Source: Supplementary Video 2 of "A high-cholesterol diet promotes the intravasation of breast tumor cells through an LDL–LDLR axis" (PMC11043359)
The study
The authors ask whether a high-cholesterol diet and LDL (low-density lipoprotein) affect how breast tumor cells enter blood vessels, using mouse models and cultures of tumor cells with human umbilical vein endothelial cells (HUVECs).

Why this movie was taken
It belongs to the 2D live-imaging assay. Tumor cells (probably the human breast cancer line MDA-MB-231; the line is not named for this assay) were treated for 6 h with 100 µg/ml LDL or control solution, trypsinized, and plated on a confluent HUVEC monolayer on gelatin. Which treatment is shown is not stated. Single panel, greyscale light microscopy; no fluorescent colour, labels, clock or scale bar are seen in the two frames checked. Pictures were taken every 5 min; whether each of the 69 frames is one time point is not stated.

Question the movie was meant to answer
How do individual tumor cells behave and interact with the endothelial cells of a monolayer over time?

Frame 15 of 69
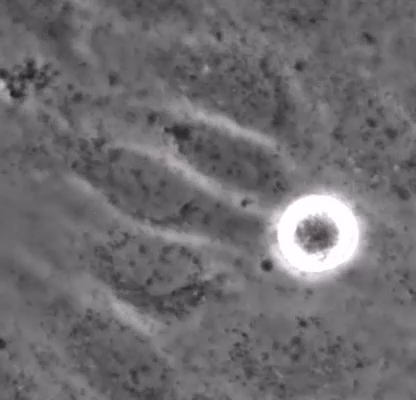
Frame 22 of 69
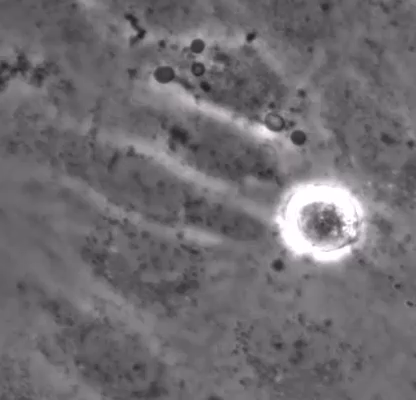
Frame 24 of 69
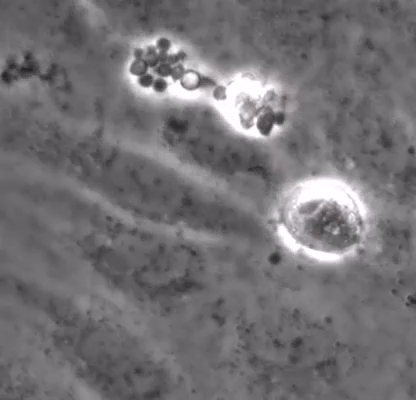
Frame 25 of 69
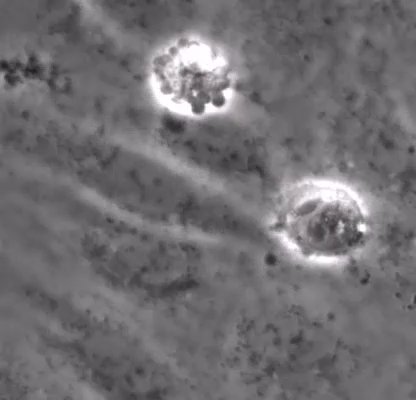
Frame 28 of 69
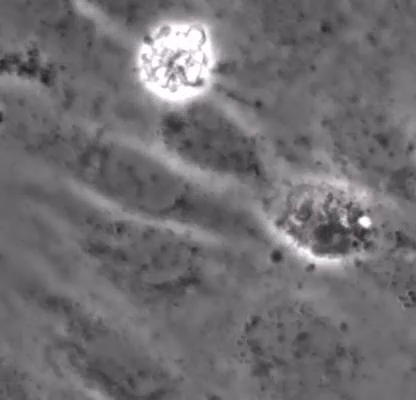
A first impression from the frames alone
A sheet cell collapses in the same few frames in which the tumor cell starts to lose its rounded state. Seen: at frame 20 the tumor cell is a smooth, tight sphere and the upper sheet cell is flat. At frame 22 the sheet cell carries phase-dark blebs, and the tumor cell's margin is already uneven and doubled. By frame 24 the sheet cell has rounded into two joined lumps and the tumor halo has thinned; by frame 28 the tumor cell is largely flat. The two changes start together within the sampling shown, so neither clearly leads. Known: losing one cell from a monolayer releases junctions and tension locally. Inference: the collapse may have eased entry, tumor signals or pulling may have triggered the collapse, a shared stress may have hit both, or the timing is chance. One event cannot separate these.

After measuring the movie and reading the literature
Vessel-lining cell collapses as tumor cell flattens nearby
In one of the three tumor cells that could be watched, a nearby cell of the blood-vessel-lining sheet blebbed and balled up within two frames of the tumor cell starting to flatten; one event cannot show a link, and tumor cells dislodging such sheet cells is already known.

The tests that would decide this, tumor-free monolayers, many fields and labels for identity and death, cannot be run on these files. What follows is one event.

Tumor cells plated on a HUVEC sheet sit as bright balls, then lose their halo as they flatten into it. Near this tumor cell a flat sheet cell is unremarkable until frame 21, carries dark blebs at 22, is a shrunken spindle at 23, two lumps at 24, and one bleb-covered ball from 25. Its frame-to-frame change rises from below 10 to above 50 grey levels while four control regions stay flat, so the collapse is real.

The first reader said neither change leads. The tumor halo falls from 85-91 px to 81 and 77 px at frames 20 and 21, before the first bleb at 22. That is a slight tumor-first order, but the halo opens at 22 together with the blebs, and movie 1's upper tumor cell opens with no earlier shrinkage. I therefore give the lead little weight. The nearest bleb is 39 px from the halo; contact is not visible.

Across both movies, 1 of 3 tumor cells has a timed collapse within two frames of flattening onset, and 2 of 3 timed collapses occur with no flattening. A clipped fourth body is close in time to the lower cell of movie 1 and could be a second match. A shuffle gives 7-15% for this movie alone and 42-67% for at least one match in either movie, a rough guide from four events. Against the chance reading, movie 1's bodies lie 93-173 px from a tumor rim, so they give a background rate but not a near-neighbor control.

The source paper shows the ball in Fig. 2C but does not mark, count or discuss it. Supplementary Fig. 3A shows an intercalated tumor cell beside a gap and two irregular non-tumor nuclei, without comment; this hints at local damage but has no timing. Hamilla 2014, opened, already reports in the same system that about a quarter of HUVECs detach and some round up after incorporation. Only the onset timing in this single event goes beyond it.

Seen: a sheet cell collapses close to a tumor cell at the start of its flattening. Untested: that it is endothelial, that it dies, and that either cell influenced the other. Coincidence with background loss is slightly favored; tumor-caused detachment is the main rival; eased entry is disfavored by the order.

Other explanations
1. Tumor cell caused the collapse, by force or signals: about 30%. For: closest of all collapses seen; tumor halo shrinks 1-2 frames earlier; MDA-MB-231 cells are reported to make HUVECs detach and round up. Against: no contact seen; 2 of 3 timed collapses occur without flattening; the halo shrinkage is absent in movie 1's upper cell. 
2. Collapse eased entry: about 8%. For: strand and ridge point toward the tumor cell. Against: halo shrinkage precedes the first bleb; the tumor cell spreads in place and not into the vacated area; the upper cell in movie 1 flattens with no new collapse. 
3. Shared stress (medium, heat, light, time since plating): about 9%. For: collapses appear in the first third of both movies (8, 11, about 17, 22). Against: neighboring sheet cells unchanged. 
4. The collapsing cell is an earlier intercalated tumor cell or a mitotic HUVEC: about 2%. Against: it resembles its flat neighbors; many blebs, no division seen in over 40 frames. No label. 
5. Imaging artefact: under 1%.

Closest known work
Nearest, opened: PMC4183660 (Hamilla 2014). Same: MDA-MB-231 on HUVEC monolayers, phase contrast, halo loss as the mark of incorporation; some HUVECs detach and become spherical, about 25% detach. Differs: shown by comparing just after plating with 16 h, and described as following incorporation. What is left as new: one event in which the collapse starts at the onset of flattening, without visible contact. 
PMC8199973 (opened): breast cancer cells incorporate or displace endothelial cells; no collapse timing in passages read. 
PMC4266671 (opened): uveal melanoma intercalation; no relevant passage on endothelial loss found. 
PMC5386469 (opened): RIPK1/RIPK3 and permeability; cites Strilic 2016 on tumor-induced endothelial necroptosis. 
PMC8188212 (abstract only): APP/DR6 endothelial necroptosis and extravasation. 
PMC7889896 (abstract only): heparanase and HUVEC necroptosis without contact.

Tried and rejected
Artefact: rejected. Early change in the sheet cell before frame 22: none above its own baseline. Halo shrinkage as a general prelude to flattening: not supported, absent in movie 1's upper cell; the lower cell's track is too broken to judge. Repetition in movie 1: 2 timed collapses do not match, 1 clipped body is undecided. Distance-matched background: not possible, all movie 1 bodies are farther away. Threshold tracking of halos fails as they thin or approach each other, so late flattening times rest partly on eye inspection.

